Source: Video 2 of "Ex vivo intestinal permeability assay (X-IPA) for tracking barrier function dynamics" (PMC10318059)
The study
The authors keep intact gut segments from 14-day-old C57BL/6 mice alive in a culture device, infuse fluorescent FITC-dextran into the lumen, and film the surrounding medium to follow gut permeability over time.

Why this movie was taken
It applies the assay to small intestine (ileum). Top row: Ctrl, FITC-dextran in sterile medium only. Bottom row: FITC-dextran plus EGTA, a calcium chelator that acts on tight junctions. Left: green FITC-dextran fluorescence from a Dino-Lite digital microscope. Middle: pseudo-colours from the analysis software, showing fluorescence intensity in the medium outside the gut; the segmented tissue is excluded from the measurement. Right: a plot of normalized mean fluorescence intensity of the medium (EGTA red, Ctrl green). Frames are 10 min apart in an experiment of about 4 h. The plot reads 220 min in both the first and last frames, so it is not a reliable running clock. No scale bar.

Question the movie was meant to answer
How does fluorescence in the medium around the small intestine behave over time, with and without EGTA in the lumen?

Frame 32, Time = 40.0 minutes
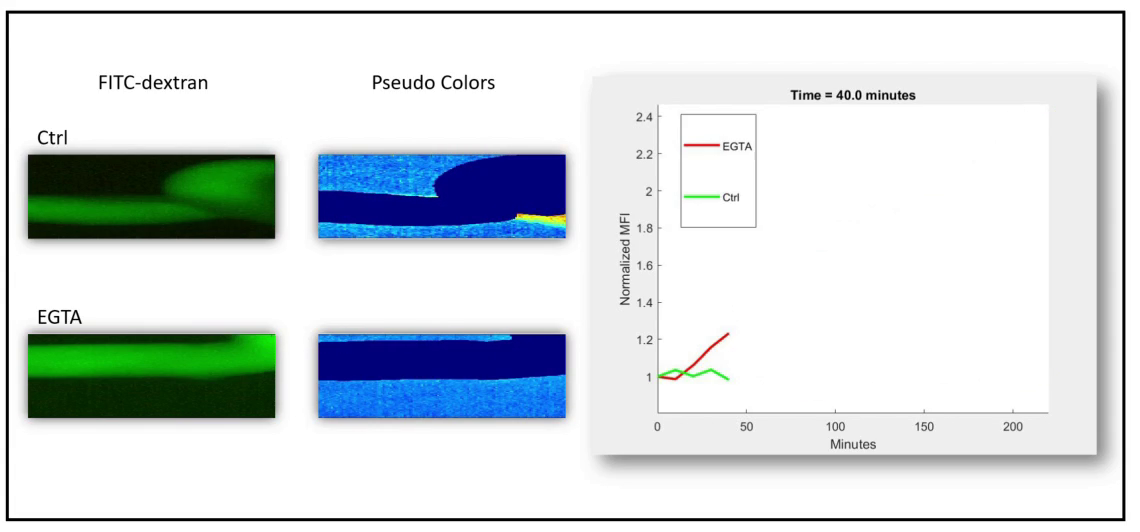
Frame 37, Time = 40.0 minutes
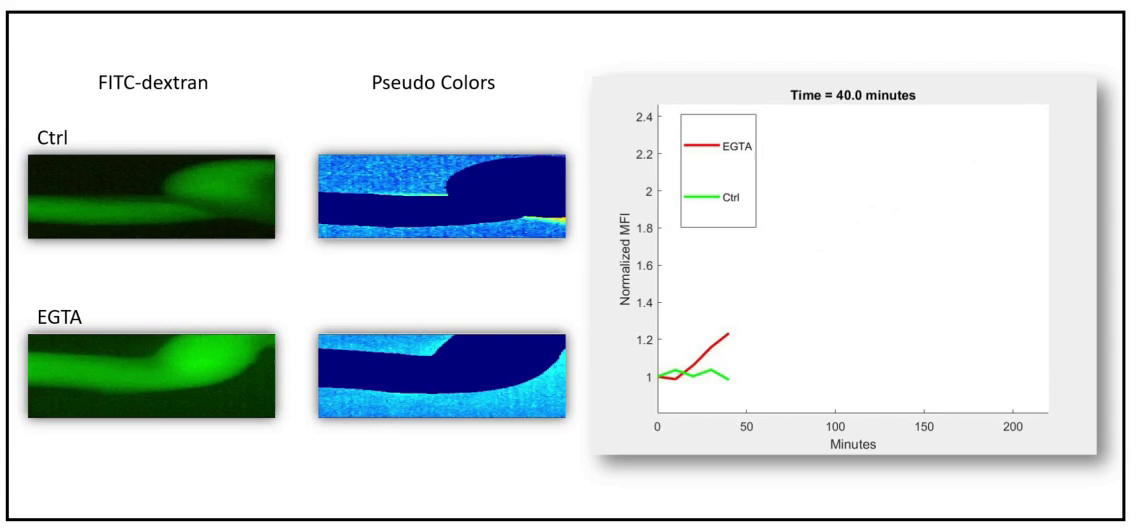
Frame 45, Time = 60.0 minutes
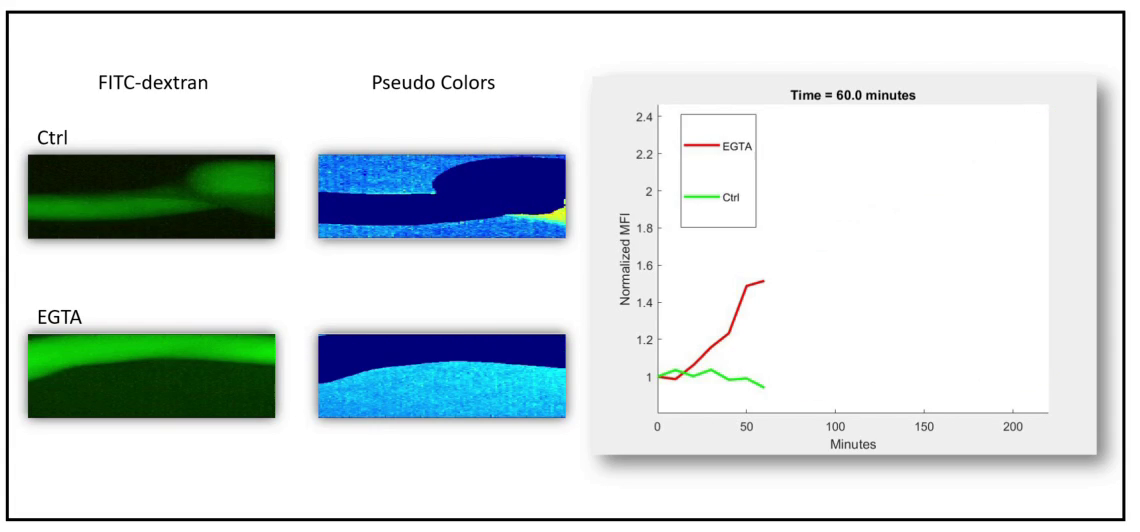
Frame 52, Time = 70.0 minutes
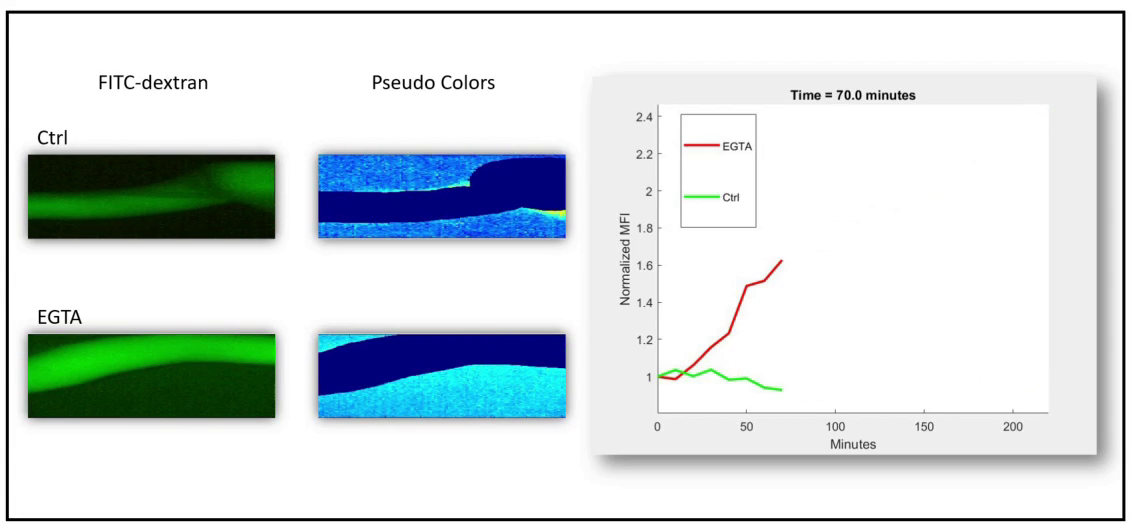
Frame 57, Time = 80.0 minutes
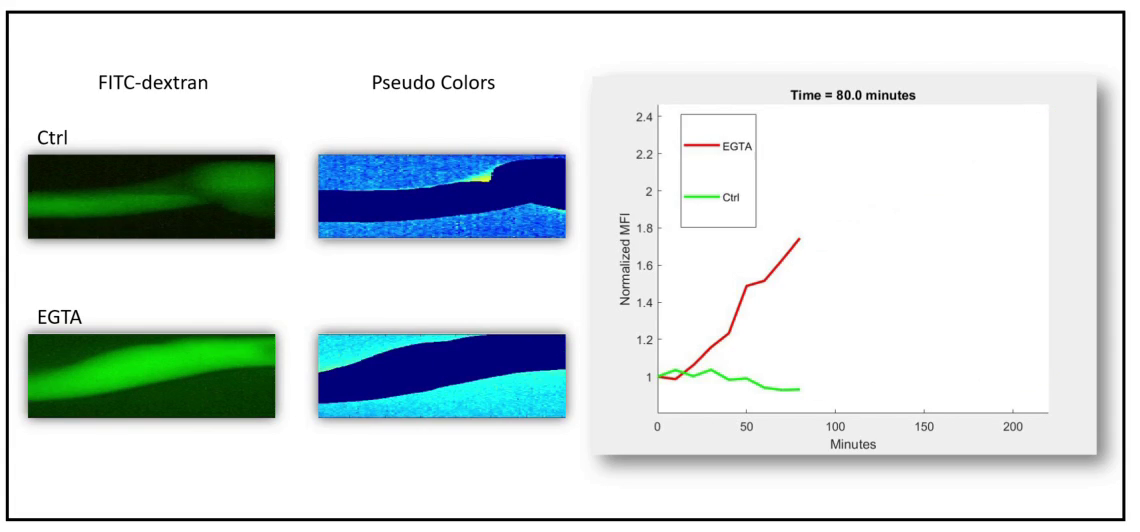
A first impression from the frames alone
The largest dextran step coincides with an abrupt bulge and shift of the gut: pressure-driven leak or a mechanical leak. Seen: the EGTA medium rises from about 1.24 to 1.49 between 40 and 50 min, the largest step in the record. In the same reading the segment bends sharply and forms a broad bright bulge beside a dimmer straight part. The bulge has gone by 60 min but the medium does not fall back. Inference: junctions already loosened by calcium chelation could act as a pressure-sensitive leak, so a contraction or infusion surge would push dextran out by convection instead of slow diffusion. In that case muscle tone sets the size of the leak once EGTA has opened the seal. An abrupt shift could also have leaked dye at a tied or cannulated end out of view, or opened a small tear. With 10 min sampling the order of bulge and burst is unknown.

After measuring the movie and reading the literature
Dextran step coincides with a gut bend
In one EGTA-treated mouse ileum the dye outside the gut brightens in its largest step just as a bend of the gut swings into view, but this single pairing cannot show whether pressure, stirring, a leak at a tie or chance produced it.

The tests that would decide the cause cannot be run here: luminal pressure was not recorded, the muscle was not blocked, both ends of the gut are out of view, and only one EGTA ileum was filmed. The cause is therefore untested.

What is seen is a real step. Medium brightness at 30, 40, 50 and 60 min is 38.9, 42.0, 52.9 and 53.8. Far from the gut it rises about 10, across the field, and stays up. Red and tissue brightness do not follow, and the control is flat. The bend image belongs to the same 50-min reading, once the unsynchronised panels are counted.

The bulge is not shown to be swelling. The gut already curves up at the right edge at 10 min and the bright bend enters the corner at 40 min. The straight part keeps its width and the edge blurs. A bend swinging into a fixed crop fits this better.

The evidence on a link is divided. Against it, the largest movement in this panel is the next interval, with a rise of only 0.9 (3.6 matched for distance), and movement size does not predict rise over 22 steps. The same holds in 12 of 13 panels across five movies. For it, the single largest rise falls on one of the three largest movements in 4 of 6 leaky panels, against 1 of 7 non-leaky. That grouping was chosen afterwards, and EGTA colon, the closest treatment match, does not show it.

The authors' calibration does not settle whether the step is exceptional. Converted through their points, matched for distance, it is not (0.49 against 0.52 ug/ml elsewhere); through their fitted curve it is (0.74 against 0.39).

I put the ordinary fast phase of EGTA leak with a coincidental bend first, at about 40%. Stirring of already leaked dye by the moving gut follows at about 25%, a leak at a tie or tear at 15% and a pressure pulse at 13%. There is no local plume like the paper's leaking example, but a remote leak could have mixed before the next image.

The paper gives ileum only as a 4-h end-point and in this movie, where the step is plotted without comment; all its text and both figures were read. Stretch raising paracellular leak is already reviewed for cell layers (PMC8305272). A burst driven by gut movement in intact EGTA-treated tissue would be new, but one interval in one gut does not establish it.

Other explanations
1. Stirring: the moving gut mixed already leaked dye into the measured patch (about 25%). For: a near-uniform rise within 10 min, where diffusion of 4 kDa dextran would cover roughly 0.4 mm (my estimate), and the post hoc pairing in leaky panels. Against: the larger 50-60 min move gave little, though the bath may have been mixed by then.
2. Leak at a tie, port or small tear out of view, opened by the shift (about 15%). For: the crop is part of a segment tied at both ports. Against: no local plume like the leaking tissue of Supplementary Fig. 2A, and the rate slows after 80 min; a remote leak mixed before the next image is not excluded.
3. Pressure pulse pushing dye through loosened junctions (about 13%). For: same reading, persists, pairing in leaky panels. Against: no pressure data, no widening of the straight part, larger movement without a burst.
4. Exposure or light change, or out-of-focus light (about 7%). Against: red and tissue do not follow and the rise persists when the gut refocuses. The edge blur at 50 min is for it.

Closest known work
Nearest opened: PMC8305272 (passages), a review with a section asking whether tension affects the leak pathway; stretch of alveolar cells and cyclic stretch of Caco-2 raised leak of larger solutes. Same: mechanical load and paracellular leak. Differs: cell layers, no EGTA, no intact gut, no burst. What would be left as new is a movement-linked burst in intact EGTA-treated gut, which is not established here.
PMC10318059 (source, opened): same tissue and EGTA rise; step plotted, not discussed.
PMC9230976 (opened, passages): fetal pig jejunum, muscle tension and permeability measured separately.
PMC4769564 (opened, passages): perfused mouse intestine with luminal pressure recorded, dextran from vessel to lumen, no EGTA.
PMC12363289, PMC3930842, PMC4370845: search entries only, not opened.
Eight searches found no pressure- or contraction-linked dextran burst in EGTA gut; the search matches titles and abstracts only.

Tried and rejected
Corrections to my first report: it said the pairing was chance and the interpretation unsupported, which was too strong. Its row count was wrong and included a meaningless clause. Its claim that putrescine 100 mM has an equal step with a nearly still gut is withdrawn: that panel's largest rise falls on its largest movement (frame 28), although another +10 rise at frame 63 came with little shape change (0.05). Its calibration argument held only for points read by eye, not for the authors' fitted curve.
Rejected: display mistiming, saturation before 200 min, gut glare as sole cause. The automatic curve reading failed at 0, 40 and 50 min. The first cross-movie scan contained title-slide resets and was rerun. Distance-matched values at 0 and 10 min are approximations.

